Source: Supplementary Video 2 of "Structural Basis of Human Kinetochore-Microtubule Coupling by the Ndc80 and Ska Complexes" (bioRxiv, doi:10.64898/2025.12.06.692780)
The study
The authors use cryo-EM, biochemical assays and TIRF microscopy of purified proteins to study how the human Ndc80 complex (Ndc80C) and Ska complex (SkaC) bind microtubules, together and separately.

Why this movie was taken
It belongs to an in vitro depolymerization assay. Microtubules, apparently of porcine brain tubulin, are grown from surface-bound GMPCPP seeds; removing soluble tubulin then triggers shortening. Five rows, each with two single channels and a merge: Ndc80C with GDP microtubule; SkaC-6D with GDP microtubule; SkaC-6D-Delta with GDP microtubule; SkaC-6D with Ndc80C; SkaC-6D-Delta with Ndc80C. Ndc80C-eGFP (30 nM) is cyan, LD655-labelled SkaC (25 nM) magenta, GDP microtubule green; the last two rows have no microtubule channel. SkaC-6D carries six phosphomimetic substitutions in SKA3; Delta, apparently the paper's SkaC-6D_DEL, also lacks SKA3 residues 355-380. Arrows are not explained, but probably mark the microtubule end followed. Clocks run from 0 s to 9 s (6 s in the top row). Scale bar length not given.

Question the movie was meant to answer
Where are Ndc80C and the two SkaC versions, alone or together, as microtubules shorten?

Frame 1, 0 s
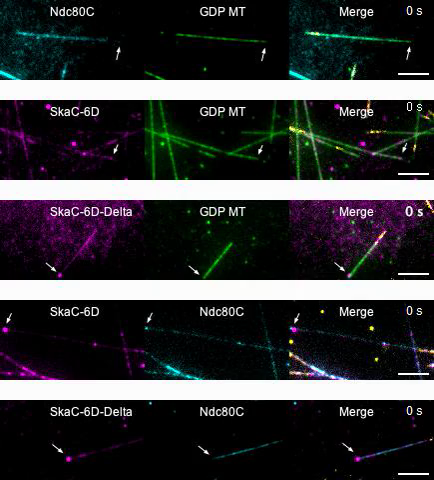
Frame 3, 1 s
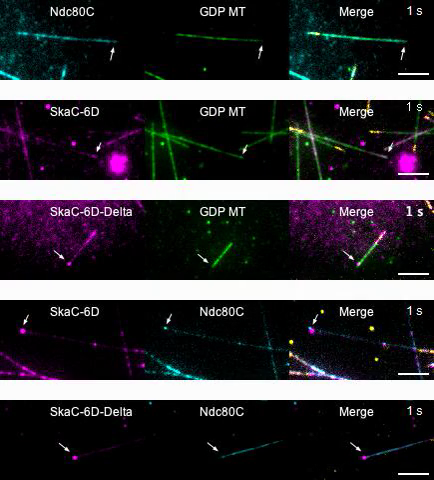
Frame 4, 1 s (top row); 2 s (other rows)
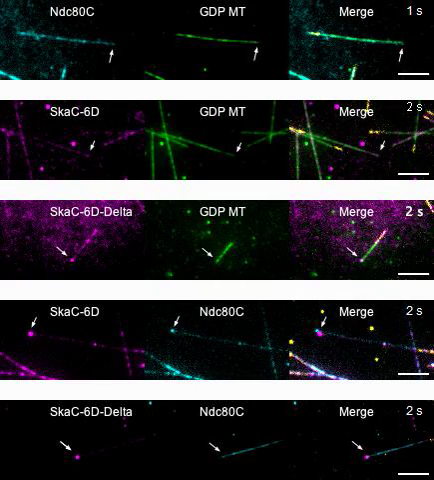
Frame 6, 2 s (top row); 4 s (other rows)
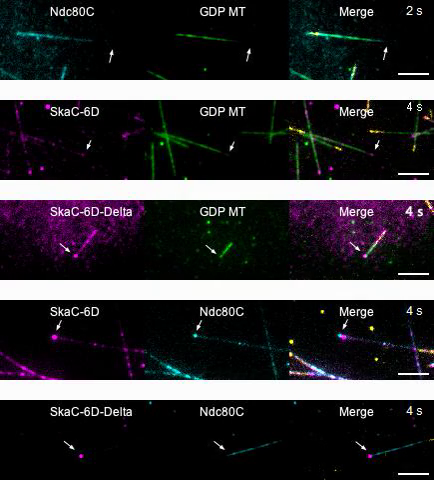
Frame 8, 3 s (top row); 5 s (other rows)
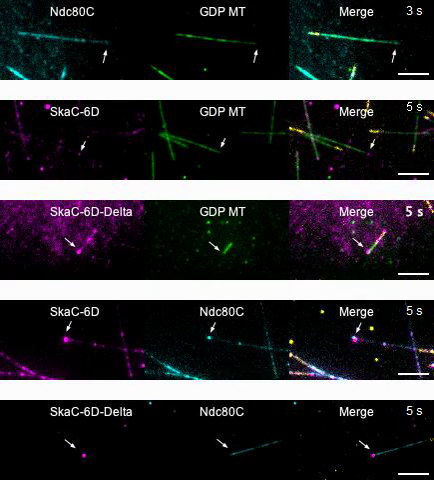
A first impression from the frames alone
Ndc80C rides the end beside SkaC-6D but stays a plain lattice coat beside tip-tracking Delta, even when both ends retreat equally slowly. Seen: both Ska versions keep a bright spot at the retreating end throughout. A compact Ndc80C spot moves only with SkaC-6D. Over the last exposures both ends creep at about the same pace and the difference remains, so fast retreat does not explain it. Inference: SKA3 355-380 is dispensable for Ska tip tracking but needed to bring Ndc80C along. The deletion therefore separates end-tracking from coupling. Limits: one microtubule per condition, and no tubulin channel in either row.

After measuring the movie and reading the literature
SKA3 tether carries Ndc80 with shrinking microtubule ends
As a microtubule shrinks, a spot of Ndc80 complex travels back with the end when full-length Ska is present, but not when Ska lacks a short stretch of SKA3, although the shortened Ska still follows the end itself; the source paper already reports and counts this.

First, what could not be tested. The movie has one end per condition (1 of 1 with an Ndc80C spot for SkaC-6D, 0 of 1 for the deletion), no tubulin channel in these rows and unknown scaling. The paper's only other movie is an animation.

Kinetochores must hold microtubule ends that are falling apart. Ska follows such ends; single Ndc80 complexes do not. Does a short stretch of SKA3 let Ska bring Ndc80 along?

The observation is real. A Ska spot stays at the end in 13 of 13 frames in both rows. With SkaC-6D, Ndc80C at the end exceeds every lattice value in 12 of 13 frames; in the other frame the arrow mask clips a spot that is visible by eye. With the deletion, 0 of 13 frames have such a peak within 4 pixels of the Ska spot. Narrow-window median ratios are 2.70 and 0.32.

Some measurements go against a clean picture. The deletion's coat has a brighter patch 6-7 pixels behind the end in frames 8 and 13, and with that wider window the two ranges touch. The Ska spot is brighter in the SkaC-6D row, so unequal Ska amount is not excluded.

The speed statement needs trimming. Over frames 7-13 the ends retreat at 2.2 and 1.9 pixels per frame, but in the final frames SkaC-6D is slower, about 1 against 1.8. The argument survives because Ndc80C also rode the SkaC-6D end at 9.5 pixels per frame.

'Beside' is probably timing: the offset follows end speed, and more so after subtracting a static two-colour spot, although that spot also jitters.

The interpretation is supported, mostly by the authors' own data, and it is their conclusion. They write that deletion did not abolish Ska tip tracking but largely prevented Ska from conferring it on Ndc80C, citing this video. Fig. 5f shows kymographs; Fig. 5g, read by eye, gives Ndc80C tracking near 48% with full-length Ska and near 5% with the deletion, with Ska itself at 65-68% (N = 35). 'Largely needed' is therefore better than 'needed'. Structure and pelleting support contact, but the deletion also removes two phosphomimetic residues, so the mechanism within this assay is inferred.

The nearest independent paper I opened showed phosphorylated Ska giving end tracking to a poorly tracking Ndc80 oligomer. Only the speed comparison is left, on one end each. Verdict: real, broadly right, already in the source paper.

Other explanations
1. Fast retreat strips Ndc80C. Against: Ndc80C rides the faster end (9.5 px/frame, SkaC-6D) and is absent from the slower Delta end (about 2 px/frame). Rejected for this pair, about 1%.
2. More Ska at the SkaC-6D end carries more Ndc80C passively. For: Ska end signal 1.3-2.7x higher, unknown scaling. Against: equal Ska tracking frequency in Fig. 5g, though that counts tracking, not amount. Not excluded by the movie; about 5%.
3. A two-colour aggregate or multimer rides the SkaC-6D end. For: near-saturated Ska spot (peak 232-255), static two-colour spots on the same microtubule, multimers track without Ska (PMC5940359, abstract only). Against: mass photometry gives mostly single complexes in the cryo-EM preparations (not shown for the SNAP versions), and the paper's counts differ by Ska version. As the whole cause about 3%.
4. Display scaling or bleed-through. Against: within-channel ratio; a bright Delta spot gives no cyan spot. About 1%.

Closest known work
Nearest: the source preprint itself (10.64898/2025.12.06.692780, PMC12822813; opened by DOI): same result, same movie, counted.
PMC6927755 (opened; eLife 2019): phosphorylated, not dephosphorylated, Ska confers end tracking on poorly tracking trivalent Ndc80-delta80; T358A/T360A blocks efficient complex formation. Same logic; differs in oligomeric tailless Ndc80 and no tether deletion in the tracking assay passages read.
PMC13144512 (opened; EMBO J 2026): lists a near-identical SKA3 delta351-377; T358/360A Ska fails to stabilise ends with Ndc80. End stability, not Ndc80 tracking, in the passages read.
PMC13228555 (opened; preprint 2026): SKA3 350-393 modelled on NDC80/NUF2 and important for mitosis; cellular.
PMC5940359 (abstract only): single NDC80 complexes do not track shortening ends, multimers do.
Left as new: only the speed comparison, on one end per condition.

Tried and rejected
Ndc80C lying outside Ska as a structural feature: it follows end speed (r=-0.79; -0.85 after subtracting the static spot) and is near zero when slow, which fits sequential exposure, although acquisition order is not stated in the passages read and the static spot itself jitters.
Square-window peak search at the Delta end: picked up lattice; replaced by axial profiles.
Pooling frames for a p value: dropped, frames are not independent.
White pixels at the Delta end in late merges: overlap of Ska spot and coat; no end peak in the cyan panel.
Brighter patch 6-7 px behind the Delta spot: kept as a result against, not called tracking.
Unmasked ratios of the SkaC-6D row: not used except to locate the frame 3 spot, since arrow fringes can inflate them.
Delta vanishing from the lattice (90 to about 0 by frame 7): bleaching, wash-out and display cut-off cannot be separated.

